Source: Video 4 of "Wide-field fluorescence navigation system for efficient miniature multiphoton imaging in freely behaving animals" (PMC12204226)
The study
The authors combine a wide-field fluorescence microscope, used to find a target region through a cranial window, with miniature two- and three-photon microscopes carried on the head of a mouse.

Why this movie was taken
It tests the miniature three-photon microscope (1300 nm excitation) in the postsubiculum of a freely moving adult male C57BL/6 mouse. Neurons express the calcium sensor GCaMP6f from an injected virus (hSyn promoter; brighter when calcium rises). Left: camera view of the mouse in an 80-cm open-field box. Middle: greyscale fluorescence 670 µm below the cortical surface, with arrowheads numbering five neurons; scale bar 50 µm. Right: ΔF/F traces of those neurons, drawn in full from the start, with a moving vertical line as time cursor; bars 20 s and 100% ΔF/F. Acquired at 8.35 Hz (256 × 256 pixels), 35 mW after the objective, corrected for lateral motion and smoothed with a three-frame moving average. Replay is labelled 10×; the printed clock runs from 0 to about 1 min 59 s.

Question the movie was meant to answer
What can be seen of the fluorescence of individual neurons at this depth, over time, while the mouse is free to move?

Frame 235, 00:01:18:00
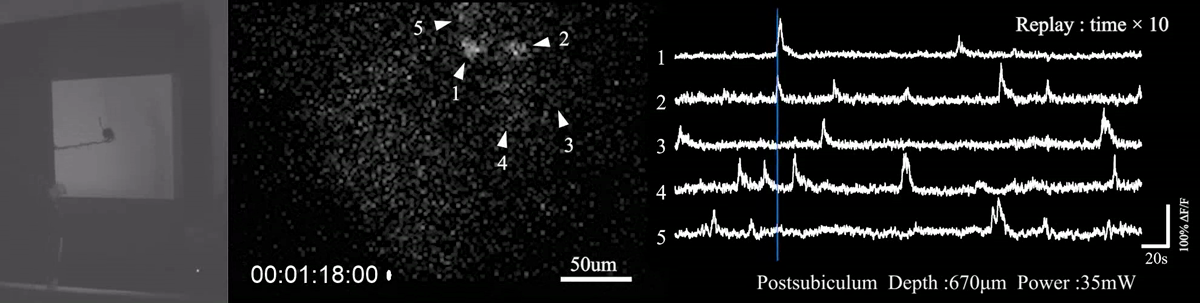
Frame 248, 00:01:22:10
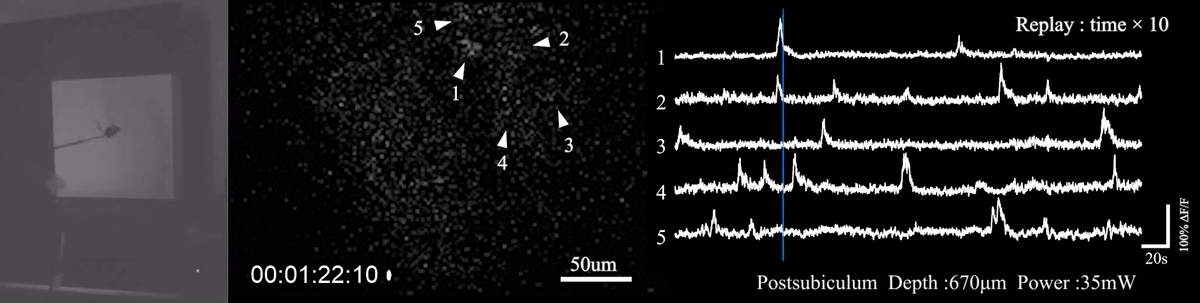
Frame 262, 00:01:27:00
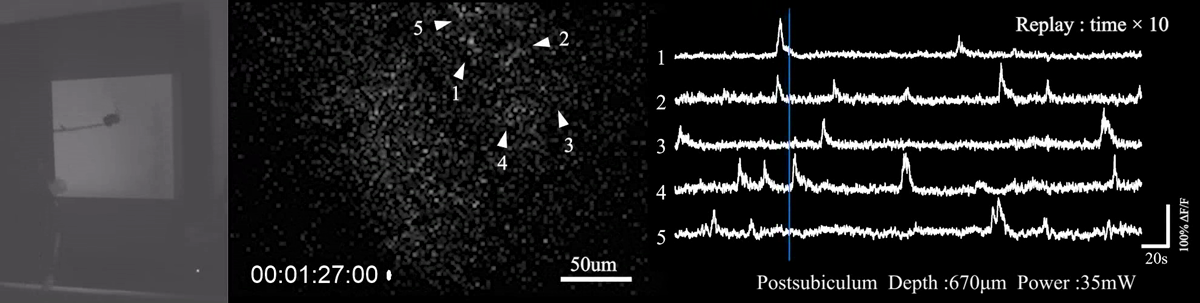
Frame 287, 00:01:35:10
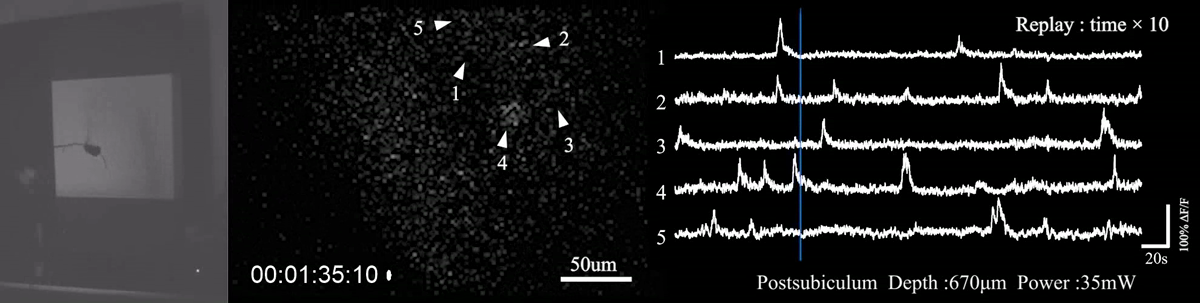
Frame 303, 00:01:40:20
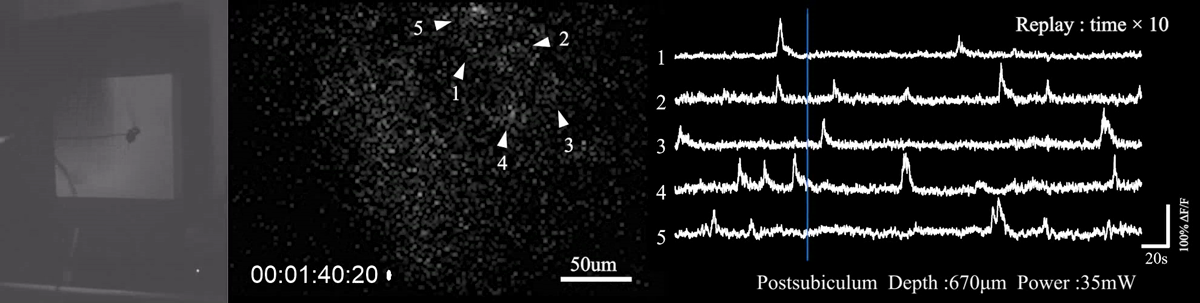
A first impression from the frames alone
The two clearest joint activations both begin while the body is still. Seen: neurons 1 and 2 rise together near 77 s with the mouse nearly motionless. Neuron 3 and its neighbour rise together near 111 s, two or three seconds after a turn has stopped, and both fade while body and headpiece hold. Many full turns pass with no numbered cell active. Established: a direction-tuned cell should keep firing while the head stays at its preferred heading, though with some adaptation. Inference: stillness may give a long dwell at one heading, letting calcium sum in cells with shared tuning, or may favour a quiet-state network input. The self-ended decay fits adaptation or a transient input. Counterexamples limit the claim: single cells fire during rotation, and neuron 5 and a distant patch brightened together during a turn near 29 s.

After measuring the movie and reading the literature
Two joint neuron flashes begin around mouse's pauses
In one two-minute clip of one freely moving mouse, 2 of 5 joint flashes of deep-brain neurons began as or after the animal stopped turning and 3 began while it turned, so the clip does not show that stillness causes joint activity.

Two tests needed for the first reader's claim came out against it or cannot be run. Joint events are not significantly more common in pauses: 2 of 5, circular-shift p=0.16, falling to 1 of 5 with a slightly later definition of onset or pause. Field recording and head tracking for the whole session were not supplied.

What is seen is real. The mouse turns almost constantly, in both directions, about 17 turns' worth by 107 s, with long pauses at about 76.5-81 s and from 107 s to the end. Neurons 2 and 1 rise at 76.3-77.0 s, as a turn ends, and pass half-decay by 81.3 s, just before the head moves again. Neuron 3 and an unnumbered neighbour rise at 110.3-110.7 s, about 3.5 s after the turn and 1.3-2 s after a last head shift. Neuron 3 fades in the held pose; its neighbour is still raised at 119 s. The spots are separate and inverted data give no events. So the first pair starts at the stop, not in settled stillness, and 'both fade' holds fully only for neuron 3.

Three of 5 joint events start in turning, at 27.3, 48 (weak) and 67 s. Single onsets in pauses are 3 or 4 of 16 (p=0.41 or 0.19). Five events give little power, and baselines are steadier in pauses, so weak events in turns may be missed.

Shared heading tuning is weakly supported. Each pair fired together on 1 of 20 and 1 of 17 visits to its heading, each time the longest. Against a flat rejection, neuron 1 rose 0.86 on another 2-s dwell and neuron 3 was high on two early passes. But the partners separate: neuron 1 fires at about 214 s without 2, neuron 2 about five times without 1, and the only clearly correlated numbered pair of 10 is 2-5. Neuron 3 fired early, in rotation, without its neighbour. Most excitatory cells in this area are reported as direction-tuned, but not all layers need be.

A quiet-state input is untested; the nearest paper studied thalamus in sleep.

The source paper plots traces 1-5 in Fig. 8d but no analysis of behaviour was found. No other movie can replicate this.

My inference: sparse events, two coinciding with pauses, probably by chance. The cause is untested and nothing here extends beyond one clip of one mouse.

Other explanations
1. Long dwell at a shared preferred heading (about 15%).
FOR: 87% of putative excitatory cells in mouse postsubiculum are head-direction cells (PMC11001581). Each pair fired on the longest visit to its heading (5.7 and 13 s): 1 of 20 visits for pair 1 and 1 of 17 for pair 2 as pairs. Two weaker signals favour tuning: neuron 1 rose 0.86 in a 2.0-s dwell at its heading (88.0-89.7 s) and neuron 2 rose 0.44 at 39-40 s; neuron 3 was high on the N passes at 3.3 and 8.0 s, though it stayed high through whole turns then.
AGAINST: a 2.3-s dwell at the pair-1 heading gave 0.25 and 0.11; pair 2 began about 3.5 s after reaching its heading and neuron 3 decayed while it was held; the partners fire apart. Neuron 2's next drawn event, about 120 s, comes just after the mouse is last seen about 155 deg from its 77-s heading (inference, the clip ends and the last pixels are inconclusive, z 2.9).

2. Quiet-state network input such as awake ripples (about 10%). FOR: events in pauses that largely end by themselves. AGAINST: pair 1 starts as the turn ends; untestable without field recording.

3. Focus or motion artefact creating the events (under 3%): excluded largely by a check. Detection bias against weak events in turning (plausible, not excluded) would exaggerate any link to stillness.

4. Signal spill between neighbours (under 3%): separate spots, different peak times.

5. Turn-stop, place or other variable (about 5%, untested).

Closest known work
Nearest opened: PMC11001581 (passages): ensembles of mouse postsubiculum in free movement, 87% of putative excitatory cells head-direction tuned. Same area and species; differs in being electrical, with tuning curves mostly from epochs above 2 cm/s. Left as new: only a description of 2 joint events around pauses in 1 mouse.
PMC7239903 (opened, passages): thalamic head-direction cells around ripples in NREM sleep; awake ripples not analysed.
PMC4927294 (opened, abstract only): rat presubiculum layer 3 cells direction-tuned, layer 2 not; the layer imaged here is unknown.
PMC8970296 (opened, passages): miniature two-photon imaging with direction-tuned cells in other areas.
PMC10089923 (not opened; search abstract): three-photon head-mounted imaging of visual cortex.
Seven searches on this area and on immobility gave no paper on pause-linked pairs in postsubiculum; the search covers titles and abstracts of open papers only.

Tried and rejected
Automatic body-axis orientation replaced by hand-read headings. Two trace digitisations used wrong rows and were discarded; a check takes rows from the pixels. The first shift test (2 of 4, p=0.11) used an inconsistent list of groups and is replaced by a check. Heading-locked brightness: only 20.7-22.1 across eight headings. The 53-s event beside neuron 3 is about 9 um away and trace 3 is flat then, so probably another cell. A late rise of neuron 2 in the second pause: z 2.9 and the brightest change is elsewhere, inconclusive. Checks failed and are not used (a check gave only the array size).

